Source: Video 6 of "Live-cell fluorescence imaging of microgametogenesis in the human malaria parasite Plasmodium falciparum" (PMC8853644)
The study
The authors develop a live widefield fluorescence workflow to follow male gametocytes (microgametocytes) of P. falciparum, inside human erythrocytes in culture, as they turn into male gametes, and use it to test inhibitors.

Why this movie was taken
It is an additional example of the early stages, filmed alongside the main-figure examples. Strain NF54, no inhibitor mentioned for this movie. Gametocytes were activated by adding them to ookinete medium at room temperature. Magenta: SiR-tubulin, microtubules. Green: WGA-488, erythrocyte membrane. Blue: Vybrant DyeCycle Violet, DNA. Z-stacks (0.2 µm steps, about 24-44 slices) were deconvolved. The caption mentions a 3D sectioned view and a maximum projection; the frames supplied show one panel, and which view it is is unsure. No clock or scale bar is visible. Early-stage films generally cover 0-10 min after activation, mostly starting at 1-2 min, in bursts of up to 10 frames broken up by brightfield imaging, so intervals may be uneven.

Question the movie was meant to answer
How do the parasite's microtubules and DNA, and the host erythrocyte, behave during early microgametogenesis, and how are they positioned relative to each other?

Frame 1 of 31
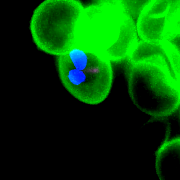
The system is a male *P. falciparum* gametocyte lying inside an erythrocyte whose membrane is labelled by WGA, in a clump of neighbouring red cells that show no parasite DNA. From other work, a temperature drop and xanthurenic acid in the medium trigger cGMP and calcium signalling. The gametocyte then rounds up, replicates its genome three times to about 8N within roughly 10-15 minutes, and turns its microtubule-organising centre (MTOC) into basal bodies. These nucleate eight axonemes in the cytoplasm while spindles work inside an intact nucleus. The parasite must also break its vacuole and the host membrane before the flagellated gametes can swim out. The movie asks how these events are coordinated in space.

Here the microtubule program seems barely under way: SiR-tubulin marks only one short, faint streak, starting near where two DNA lobes meet. This is probably a young MTOC-associated structure, but a spindle and a nascent axoneme cannot be told apart. The lobes could be one constricted nucleus or two DNA masses overlapping in depth, so they do not prove division. The host cell is oval and its WGA outline looks continuous, so egress has not visibly begun. The darker, WGA-poor area around the streak is probably parasite cytoplasm.

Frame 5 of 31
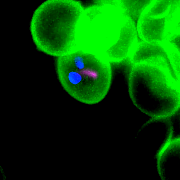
The parasite is building or bundling microtubules beside its DNA. SiR-tubulin fluoresces mainly when bound to polymer, and its streak brightens and thickens step by step while lengthening little. One end stays near the cleft between the DNA lobes, and the far end becomes brightest and swings slightly. This fits more polymer being added to a structure anchored near the nucleus, probably at the MTOC, although continued dye uptake could also raise the signal. A spindle and early axonemes remain indistinguishable.

The DNA signal shrinks steadily in both lobes, more in the one nearer the neighbouring cells, and a gap opens between them. Replication should add DNA, so bleaching of the DNA dye, or the nucleus leaving the imaged depth, explains this better than genome loss. The gap is therefore weak evidence for division, and true compaction cannot be excluded.

The host's WGA outline stays continuous, so its membrane shows no sign of rupture as the microtubule signal grows.

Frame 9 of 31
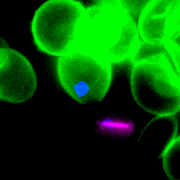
The gametocyte escapes its red cell through a single opening while it is probably still in its first mitosis and before any flagellum is visible. The host's free margin first flattens; by the next time point it is open and the parasite is passing out. The parasite then lies free and turns, with no WGA-labelled coat. The host stays behind as an open shell rather than fragmenting, which suggests local rupture. From other work, secreted pore-forming and membrane-weakening proteins drive this step, and P. falciparum gametes leave through one exit point [PMC4194377].

The microtubule streak has become a sharp, straight rod about twice as long, running along most of the elongated cell with DNA beside it. This is the form expected of the mitotic spindle, which expansion microscopy shows between two intranuclear poles soon after activation [PMC8789139]. Total SiR-tubulin signal rises about fourfold, mostly as the rod first appears, so polymer was probably added, although dye uptake or the rod lying flatter could contribute.

One DNA mass leaves beside the rod and a brighter, rounder one remains. The remnant is probably a co-infecting parasite's nucleus or, less likely, DNA torn from this one; a strand joins the two at one time point only and could be trailing DNA or motion during the z-stack. The DNA signal recovers as egress begins and then declines again, a pattern that fits bleaching with partial dye recovery better than genome loss.

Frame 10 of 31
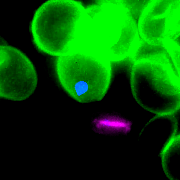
The freed gametocyte drifts only a little and keeps its elongated form, so it has not rounded up or extended any flagellum. Its microtubules still form one short bundle along the cell's long axis, with nearly the same length, width and total SiR-tubulin signal as before. The probable spindle is therefore holding steady over this step, with no clear sign of new growth or splaying.

The DNA beside the rod fades to a trace, while the mass left in the host becomes only slightly smaller. The retained mass is too bright for the display to show how much signal it loses, whereas the parasite's own DNA is close to the display's dark cut-off. Bleaching could therefore remove the weaker signal first, and a move out of the imaged depth is also possible; genome loss is not shown.

The host shell keeps its shape, and its exit margin now looks smoother, with a faint WGA-labelled edge across much of the gap. The membrane may be relaxing or partly closing after the parasite's passage, but rotation of the shell could also hide the opening, so resealing is unproven.

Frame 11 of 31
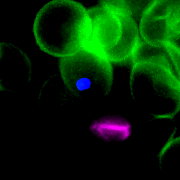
The freed gametocyte looks about a quarter wider across its short axis at nearly the same length, a possible first step in rounding up. The SiR-tubulin rod still runs lengthwise, but microtubule signal now also turns sharply away from it at one end, and fainter signal diverges near the other. If the rod is the mitotic spindle, these are probably the first axonemes leaving basal bodies at its poles: in P. falciparum, short axonemes stand at right angles to each end of the spindle [PMC8789139]. Remaining gametocyte cortical microtubules are a less likely source, because they have disappeared by this stage in that work. No flagellum projects.

Bystander red cells also change outline and lose WGA signal, so the imaged depth or display has probably shifted, perhaps between bursts. A new view of the parasite could therefore account for part of its widening and the newly visible microtubules. Its DNA is almost undetectable, which a weak, bleaching signal under this display could explain without genome loss, while the mass in the host remains strong.

The host's exit side again lacks a continuous WGA edge, so there is no sustained evidence that the membrane closed.

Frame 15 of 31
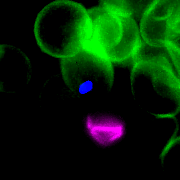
The freed gametocyte is rounding up: after holding its spindle-like form through most of the interval, it becomes about 40% broader in the last step without getting shorter. That suddenness may only reflect a pause in acquisition, and some turning of the cell could add to it, but the earlier hint of rounding now looks stronger.

Its microtubules change too. The central rod stays straight and gets no longer, but brighter SiR-tubulin arms now leave both ends, bending toward opposite sides of the cell and following its margin, and total signal rises by about half in the same step. Arms set off sharply from both ends of a straight bar are what a spindle with axonemes elongating from its polar basal bodies should look like. Display or depth changes and turning may exaggerate the growth. Splaying of the gametocyte's own cortical microtubules is less likely, since they would not grow from two points. No flagellum projects.

The parasite's DNA is now undetectable. The mass in the open host fades and shrinks within the burst and partly recovers after the pause, a pattern that fits dye bleaching, so the parasite's fainter DNA may simply have dropped below what is displayed. DNA left behind or out of depth stays open. The host mass becomes smaller and oval, partly perhaps by turning, without clear division.

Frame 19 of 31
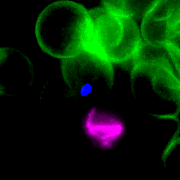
The freed gametocyte seems to be extending its microtubules around its periphery as it keeps rounding. The network holds nearly steady for most of the interval, then changes in the last step. The arm facing the host lengthens and curves along the cell margin, while on the opposite side the SiR-tubulin arms fill in and meet at a bright focus at the cell's edge. The rod gets no longer, so growth appears to be in the arms.

This strengthens the axoneme reading: a spindle confined to the nucleus should not reach the margin, and simple loss of gametocyte cortical microtubules would not lengthen arms. From other work, Plasmodium axonemes assemble within the cytoplasm and coil around the nucleus before becoming motile. Still, turning or a change of depth, perhaps during a pause, could expose existing microtubules. The focus may be an axoneme bend or crossing; no free flagellum emerges.

The parasite's DNA remains undetectable, so its relation to the arms cannot be judged. The open host persists, and the DNA mass there only turns slightly, without dividing.

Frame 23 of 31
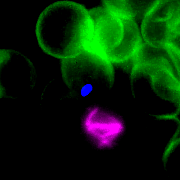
The freed gametocyte largely holds its microtubule arrangement, then its host-facing arm leans further inward in the last step. That arm keeps roughly the same length but becomes about a third brighter, more than the rod does. This fits an axoneme bundle curving within a rounding cell while polymer, or more axonemes, are added alongside; an arm lying flatter in view could look the same. Diffuse SiR-tubulin signal, probably unpolymerised tubulin or out-of-focus polymer in the cytoplasm, now lies outside the arm's curve. A pause before this step, turning or a depth change could contribute.

The rod stays straight and no longer than before, while the focus on the far side persists and becomes slightly brighter and as sharp or sharper. It could be where arms from the two ends cross or bend at the cell margin; without a basal-body marker it cannot be called an organising centre. No flagellum emerges and no beating is evident, so the cell has not visibly reached exflagellation. Its DNA remains undetectable. The open host and its undivided DNA mass show no clear further change.

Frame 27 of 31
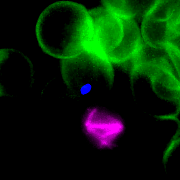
The freed gametocyte holds its shape and microtubule layout through this interval, with no beating, new arm or protruding flagellum. The straight rod and host-facing arm still meet at one end of the cell. The arm dims by about a tenth, but its angle and tip stay put and total SiR-tubulin signal changes little, so this does not show growth or disassembly. This stability suggests that the earlier abrupt rearrangements spanned longer pauses, and that remodelling is slow within a burst.

The sharp angle between rod and arm suggests two structures meeting at a shared site rather than one smoothly coiled axoneme. This is the expected layout if a spindle pole inside the nucleus is linked to basal bodies just outside it, the spindle running one way and the axonemes another. A single sharply bent bundle or a projected crossing remains possible.

The DNA left in the open host appears slightly smaller but undivided, probably through bleaching or turning. The gametocyte's DNA remains undetectable, so genome replication cannot be followed here, and the host shell stays open.

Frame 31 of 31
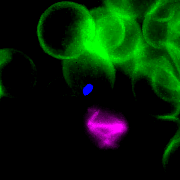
The freed gametocyte keeps its microtubule layout to the end of the movie, without beating or releasing a flagellum. The rod and host-facing arm still meet at one end of the cell. The arm's angle varies back and forth, so it shows no progressive bending, and neither the rod nor the total SiR-tubulin signal grows. The gametocyte drifts by only a small fraction of its length, little more than its neighbours, which gives no evidence of motility.

The cell has therefore left its host and laid out a rod with arms at its ends, most simply read as a spindle with young axonemes, but it has not reached exflagellation. Recording probably ended too early, since exflagellation usually comes later, although stalled development cannot be excluded. No basal-body, kinetochore or axoneme marker is present, so these identities rest on layout.

The DNA mass in the open host stays single. Its display looks saturated, so its DNA content cannot be judged, and the gametocyte's own DNA remains undetectable. The movie thus shows egress and microtubule remodelling, but not how they relate to replication.

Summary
A male gametocyte must leave its red cell, reorganise its microtubules and replicate its DNA before it can release flagellated gametes. No clock is visible, so I give times as frames; similar films cover roughly 0–10 min after activation. In frames 1–5 the gametocyte lies in an intact, WGA-outlined host, and a faint SiR-tubulin streak beside two DNA lobes brightens, through polymerisation or dye uptake. Between frames 5 and 9 the streak becomes a straight rod about twice as long, probably the mitotic spindle, while the host membrane opens at one margin and the parasite leaves, elongated and without a WGA-labelled coat; the host persists as an open shell. One DNA mass exits with the parasite, fades to a trace by frame 10 and is undetectable from frame 12, while another stays behind. From frames 11 to 23 the parasite broadens at nearly constant length and total SiR-tubulin signal roughly doubles. Microtubule arms appear at both ends of the rod and follow the cell margin, most simply read as axonemes growing from basal bodies at the spindle poles. These changes come in steps, probably because acquisition paused. From frames 23 to 31 the layout is nearly stable, with no beating or emerging flagellum.

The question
This movie answers the question partly. It is clearest for the host: the membrane is continuous in frame 1, open at one site by frame 7, and the host remains an open shell through frame 31, so egress precedes any visible flagellum. Microtubules begin as a short bundle next to DNA (frame 1), become a lengthwise rod (frames 7–10), then a rod with arms at its ends (frames 15–31). That layout matches the spindle with axonemes at right angles to its poles seen by expansion microscopy in P. falciparum [PMC8789139], so a spindle and axonemes are likely, though no marker here proves it. DNA is answered poorly: it lies beside the rod in frames 7–10, but later only the mass in the host is visible. The retained mass fades within bursts and partly recovers between them, so bleaching and a display that hides weak signal are likely reasons. Replication, division and the DNA's position relative to the arms cannot be judged.

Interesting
A DNA mass stays in the emptied host without visible tubulin (frames 8–31). It is rounder and brighter than the DNA beside the rod, so a co-infecting parasite seems likeliest; DNA torn from the gametocyte is less likely, but a strand joins the two at frame 7. My confidence is moderate. Nuclear-envelope and parasite plasma-membrane markers, with full z-stacks spanning egress, would distinguish them.

The gametocyte leaves while elongated and broadens afterwards (frames 9–23). Gametocytes are usually described as rounding up inside the red cell before egress [PMC4194377], so rounding may not need to be complete first. I am fairly sure of the shape in this view, less of the order, since the cell could have turned. Volumetric imaging of many cells with a parasite-surface marker, plus inhibitors that separate rounding from egress, would test this.

Microtubule arms become prominent only after the parasite is free (frames 11–23). In live imaging of NF54, full egress followed by axoneme assembly outside the host was one of two common routes [PMC9338275], and this cell seems to follow it. My confidence is moderate, because short axonemes could have been hidden earlier and turning could expose arms. Expansion microscopy of cells fixed around egress, with centrin, basal-body (SAS4 or SAS6) and kinetochore markers, could separate axonemes from spindle and date their start.

